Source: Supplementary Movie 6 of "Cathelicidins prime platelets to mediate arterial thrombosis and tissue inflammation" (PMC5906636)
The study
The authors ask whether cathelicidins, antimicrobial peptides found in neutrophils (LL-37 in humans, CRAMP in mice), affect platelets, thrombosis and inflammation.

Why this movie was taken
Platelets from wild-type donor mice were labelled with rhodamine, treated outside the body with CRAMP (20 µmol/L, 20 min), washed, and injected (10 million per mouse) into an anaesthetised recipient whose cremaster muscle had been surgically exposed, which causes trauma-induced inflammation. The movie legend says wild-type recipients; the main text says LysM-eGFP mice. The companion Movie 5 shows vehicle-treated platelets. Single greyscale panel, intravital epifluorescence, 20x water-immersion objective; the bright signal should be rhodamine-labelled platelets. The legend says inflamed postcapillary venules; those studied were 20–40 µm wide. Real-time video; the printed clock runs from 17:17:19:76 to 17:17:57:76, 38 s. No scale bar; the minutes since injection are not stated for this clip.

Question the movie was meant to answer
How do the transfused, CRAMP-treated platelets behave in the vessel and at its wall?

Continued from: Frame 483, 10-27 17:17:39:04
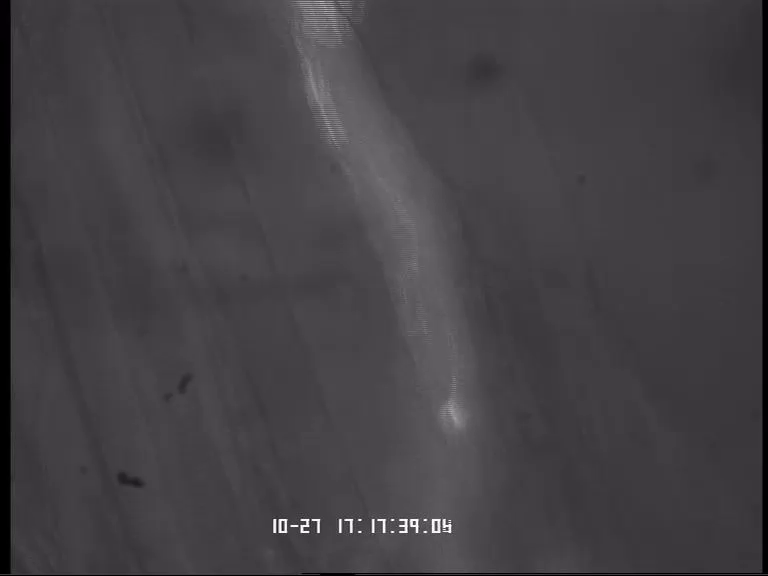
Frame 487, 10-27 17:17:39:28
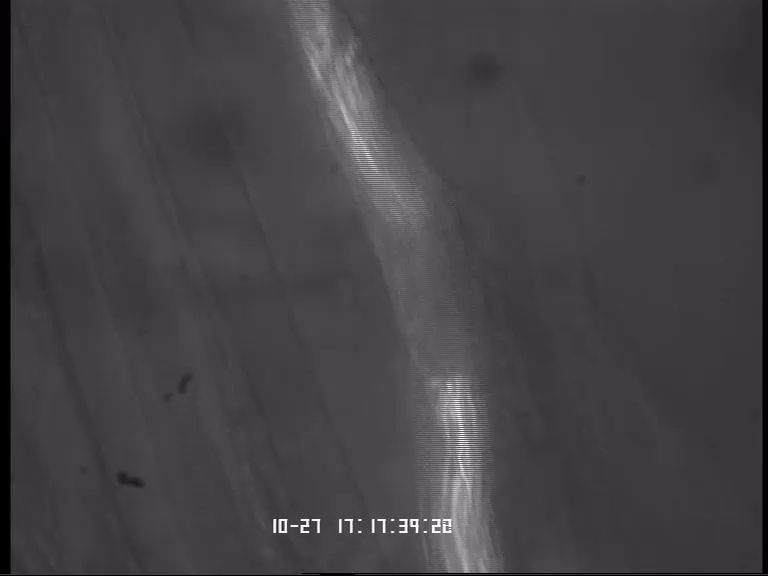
Flow drives another large rhodamine-labelled mass through the venule, and the wall does not slow it. It covers roughly 3.7 vessel diameters in 0.08 s, or about 900–1,850 µm/s in a 20–40 µm venule, among the fastest labelled traffic so far.

Several bright strands run through the mass, bending and converging at the bend. They are probably the motion tracks of separate bright units, so this may be a loose cluster of platelets and small aggregates following streamlines, rather than one tightly cross-linked clot. That weakens my earlier assumption that every mass is a single unit. A fainter labelled stream takes the opposite side of the lumen.

The nearly arrested clump does not move before the mass reaches it, but the mass now covers it, so whether its bonds survive this passage is unknown. Another, dimmer multistranded group already follows from upstream, strengthening the idea that labelled platelets travel in trains. The lumen remains open.

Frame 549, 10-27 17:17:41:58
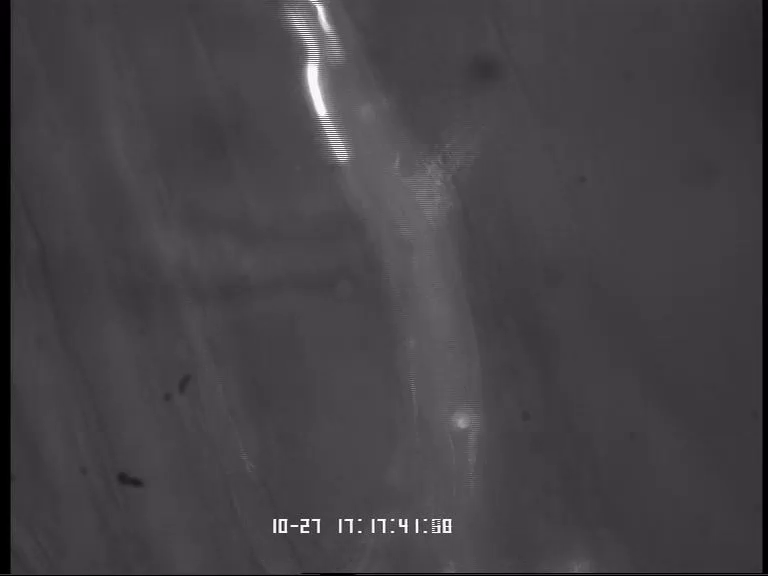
The inflamed wall keeps its hold on the clump after the large mass passes: it reappears by about 39:36 at the same place and shows no net movement beyond that of the tissue over the next two seconds (under about 1 µm/s in a 20–40 µm venule). Its bonds, whether selectins alone or with integrins, now withstand the shear of passing aggregates. This is arrest on the scale of seconds, though the usual longer tests of firm adhesion are not met.

At the bend, a grainy cloud of labelled platelets spills in from beyond the wall, through a joining side venule. Its comb edges show it is moving, so labelled platelets reach this segment by more than one route. The mouth of this tributary lies on the wall, apart from the dark patch, which sits farther down and across the lumen; the patch is therefore more likely an unlabelled adherent leukocyte than the branch mouth. Small looped and hooked streaks at 40:08 and 41:28 fit eddies where flows meet or pass an obstacle.

Upstream, another bright, compact aggregate travels along the opposite wall at perhaps 750–1,550 µm/s. The lumen remains open.

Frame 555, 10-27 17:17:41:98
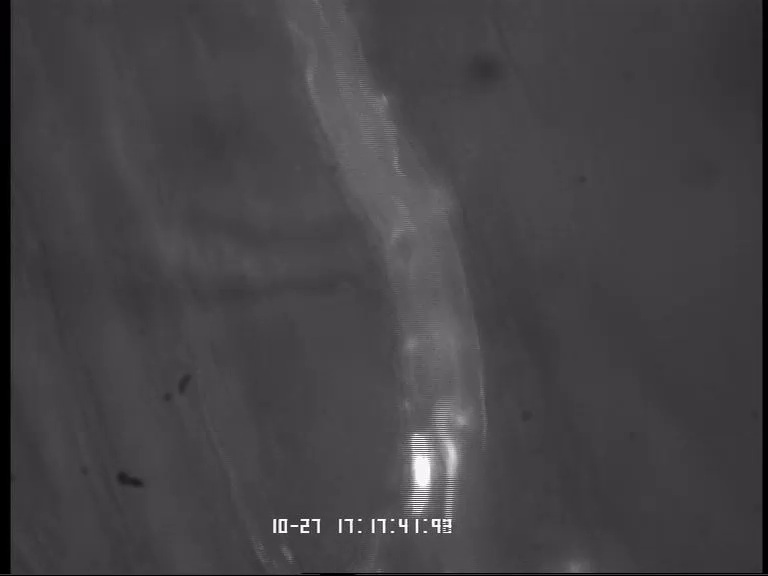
Flow sorts two labelled aggregates by their path through the lumen, while the wall captures neither. The brighter one hugs one wall and slows past the bend, from about 2.5 to 1.4 vessel diameters per 0.08 s step (roughly 600–1,250 to 350–720 µm/s in a 20–40 µm venule). The shrinking offset between its video fields agrees. The dimmer follower, nearer mid-lumen, speeds up and draws alongside. Slow near-wall and faster central flow explain this, though weak wall contacts may add drag.

The nearly arrested clump stays put as the follower slides past. A small spot on the opposite wall, beside the bright aggregate's path, also remains afterwards, so both are probably adherent, at least briefly.

The side branch's platelet cloud has cleared. A dark, faintly rimmed patch about a third of the vessel wide (roughly 7–14 µm) lies across the lumen from its mouth, and the follower bends around it. Its size and the flow parting around it fit an unlabelled adherent leukocyte.

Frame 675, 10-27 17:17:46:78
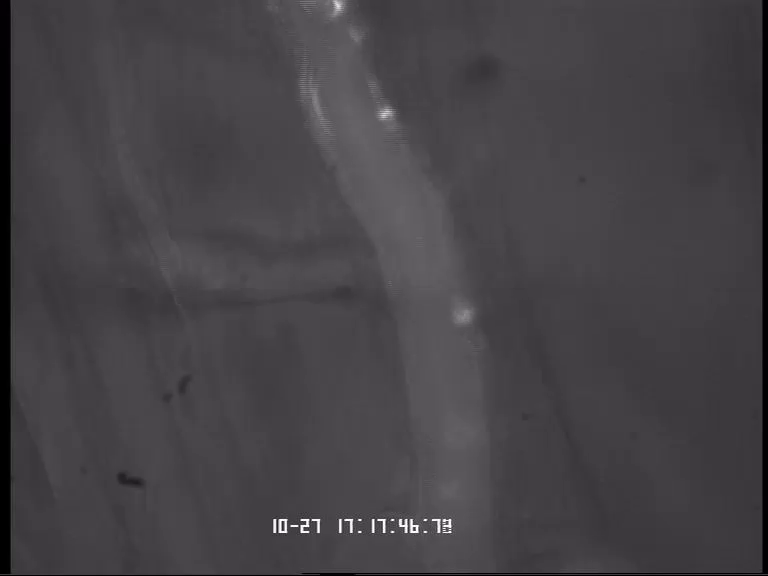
The inflamed wall is now holding or slowing several labelled bodies rather than one. The clump has not advanced measurably relative to the tissue for about seven seconds (under 1 µm/s in a 20–40 µm venule); its small apparent drift follows the muscle, which shifts downstream at the end. A faint glow remains at its site, so it is probably out of focus rather than released. This is the longest arrest so far, through the passage of several large aggregates.

The bright body farther upstream is a different cell. It probably rolled along the same wall from the bend, where a dim body had lingered beside the tributary mouth, at about 20–40 µm/s, consistent with selectin bonds and a leukocyte carrying platelets. On the upper wall another spot holds position for about two seconds, suggesting adhesion; others lie above it, sharpened by refocusing.

Smaller platelets or aggregates still stream past, and the lumen stays open. The dark patch persists as streaks skirt it, and it lies slightly farther downstream than before. A fixed branch mouth would not creep along the vessel, so an unlabelled adherent or slowly rolling leukocyte is the likelier explanation.

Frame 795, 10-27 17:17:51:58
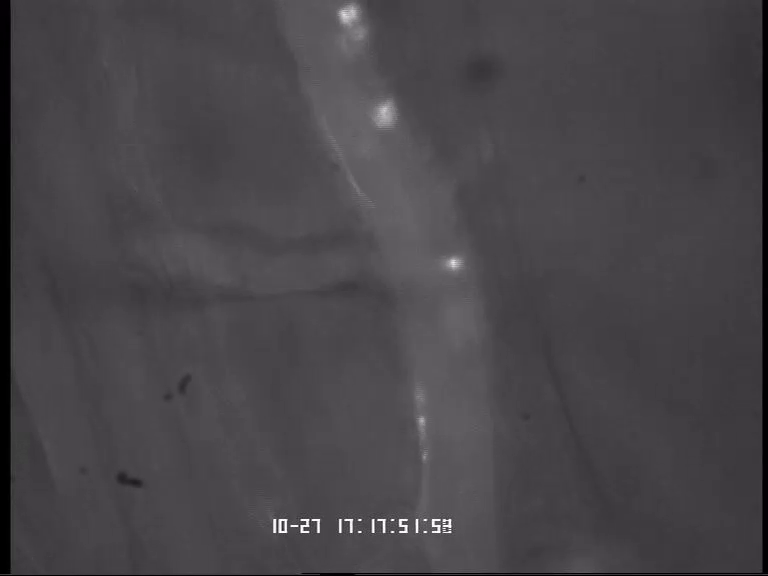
Several rhodamine-labelled bodies now roll in succession along one inflamed wall, with adhesive bonds forming and breaking under flow. At about 46:8 a brighter body appears just upstream of the upper-wall spot, which is then no longer distinct; it is probably a different cell, so the spot's release is not shown. The brighter body creeps about 0.5 vessel diameter in 1.8 s (roughly 5–11 µm/s in a 20–40 µm venule), then speeds up and reaches the bend. There the signal separates: a small bright spot stays for half a second while a larger soft body drifts on, as if a platelet group held while its neighbour rolled. Another body now rolls through the site it left, at about 40–80 µm/s, with others above it.

The body farther downstream rolls at about 20–40 µm/s, reaches the arrested clump at 48:1 and slides past it; the clump keeps its place, then dims with defocus.

The tributary meanwhile delivers a large aggregate at 46:9–47:2, and another large mass comes down the main venule at 49:6. Neither is captured. Along the opposite wall, small labelled points form a string that creeps downstream at about 12–23 µm/s, a slow train of platelet-sized bodies. The lumen stays open.

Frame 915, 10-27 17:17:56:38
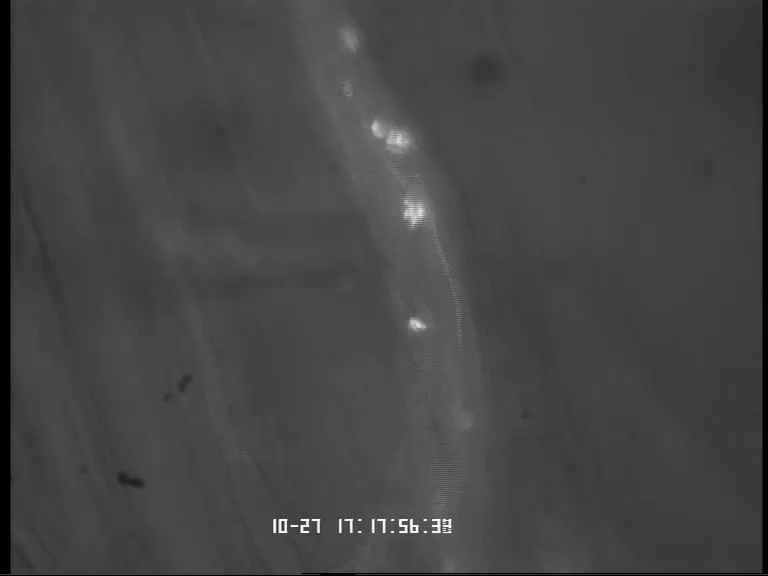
The inflamed venule now supports slow adhesion around much of its circumference, with more labelled bodies rolling at once than before. A labelled body enters along the opposite wall and probably is the one that creeps across toward mid-lumen at about 20–40 µm/s (for a 20–40 µm venule). A cell this slow in mid-lumen must be on the near or far endothelial surface, or flow would sweep it away. A smaller spot beside the side channel also creeps downstream, at about 10–20 µm/s.

On the original wall just above the bend, one body rolls in, then drifts only about 0.2 diameter in 2.4 s while streaks pass. This near-arrest, where an earlier body also slowed to a creep, strengthens the idea of a locally sticky patch just upstream of the tributary. Another labelled body rolls down from upstream and comes to rest against it, perhaps by secondary capture, perhaps by chance.

Other bodies rolled the length of the segment along that wall, the brightest at roughly 27–53 µm/s. The opposite-wall string rolled on downstream and left view within about a second. Near the downstream end a grainy group of labelled points shows for about 0.8 s. Labelled streams still pass freely and the lumen stays open.

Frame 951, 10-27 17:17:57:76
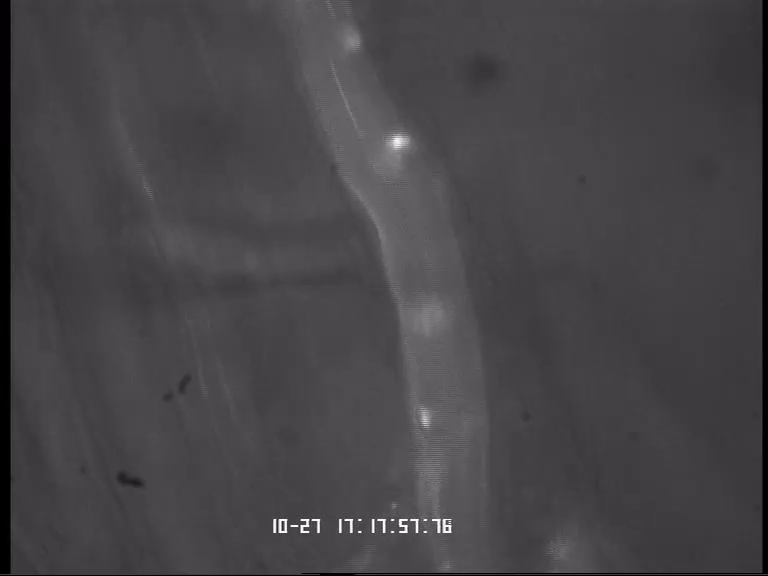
The inflamed endothelium keeps slow cells rolling and others nearly arrested in an open lumen. The mid-lumen body jumps about 0.45 vessel diameter in 0.18 s, slows, then speeds up again, averaging roughly 17–35 µm/s (for a 20–40 µm venule), as expected if few adhesive bonds share the load. It briefly resolves into four bright points around a rounded body, the best support yet for a leukocyte carrying platelets, though a small aggregate remains possible. As the side walls sharpen it blurs, supporting attachment to the near or far endothelium. The lower body rolls at a similar average speed, fastest at the end.

Above the bend, the near-arrested cell stays put while its companion swings from its upstream to its downstream side, then becomes indistinct. That suggests contact between the two cells, favouring secondary capture. Another labelled body farther upstream barely moves.

Fast platelets streak past, and the clip ends without occlusion. The movie shows mostly transient adhesion; only comparison with vehicle can attribute it to CRAMP.

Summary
In this inflamed venule, two forces compete: flow carries platelets along, while adhesive endothelium can catch cells that touch the wall. Rhodamine-labelled platelets followed two regimes. Large bright masses, either aggregates or loose trains of platelets, passed about a dozen times at roughly 300–1,900 µm/s (assuming a 20–40 µm venule), for example at 17:17:22, 23, 27, 28, 33, 39, 41, 47 and 49; one of these came in through a side venule. The wall captured none and none left a visible deposit.

Meanwhile, from the first frames, small labelled groups and rounded bodies moved along both walls in runs and pauses, the rounded ones mostly at about 10–60 µm/s. These were probably leukocytes carrying platelets, or small aggregates. One clump entered at about 28, rolled for nearly ten seconds, slowed, and from about 39 stayed at one site, with no net movement relative to the tissue for at least seven seconds while large masses passed; a glow at that site lasted much longer. From about 17:17:46, more bodies rolled or nearly stopped at once, though changing focus makes the increase uncertain. Selectin and integrin bonds are my inference; the movie labels neither. The lumen stayed open to 17:17:57:76.

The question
The movie answers partly. Most labelled traffic, including large masses, flows freely. A minority interacts with the wall, mostly as slow rolling with pauses (19:76–34:42, 51:58–57:76); a few bodies stay near one place for four seconds or more (two upper-wall spots to 24:2, the clump from 39:04, the body above the bend and one farther upstream at the end). No thrombus grows and the venule is not occluded. Whether rolling bodies are platelets alone or platelets on leukocytes is unresolved.

The matched vehicle clip (Movie 5, filmed with the same camera for the same time) shows similar rounded bodies, so these are not unique to CRAMP. There they mostly rolled past faster, at about 1–3 vessel diameters per second against about 0.5–1.4 here. None stayed near one place for four seconds, and only a few small bright masses passed. Fast bodies moved at overlapping speeds in both clips, so slow flow alone is an unlikely explanation. The difference fits stickier CRAMP-treated platelets, but it is one vessel against one, of different width, shape and labelling, so it cannot establish an effect.

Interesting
First, large labelled masses recur, sometimes in close succession (27–28, 33, 41). CRAMP may clump platelets before injection, or aggregates may form or break up upstream. Their recurrence is clear; their origin and cohesion are not, and published reports conflict on whether cathelicidin aggregates platelets (PMC10114025). Check the injected suspension by flow cytometry, block αIIbβ3, and film with high-speed confocal microscopy.

Second, rolling bodies look wider than single platelets, and one showed four bright points around a rounded body (between 56:38 and 57:76). This suggests platelets riding on leukocytes, which could help recruit both; moderate confidence, since small aggregates or dye passed to leukocytes remain possible. A dark, leukocyte-sized patch near the bend, with streams parting around it and its position creeping downstream over many seconds, suggests an unlabelled leukocyte was also held there. Image Ly6G and platelets in separate channels, then block P-selectin or PSGL-1, or deplete neutrophils.

Third, several cells slowed or paused at or just above the bend, close to the mouth of a tributary (23–26, 30–31, 47–48, 54–57). Locally disturbed flow or P-selectin-rich endothelium could create a sticky patch; low confidence from few cells. Map dwell times against P-selectin staining and measured flow across many venules.

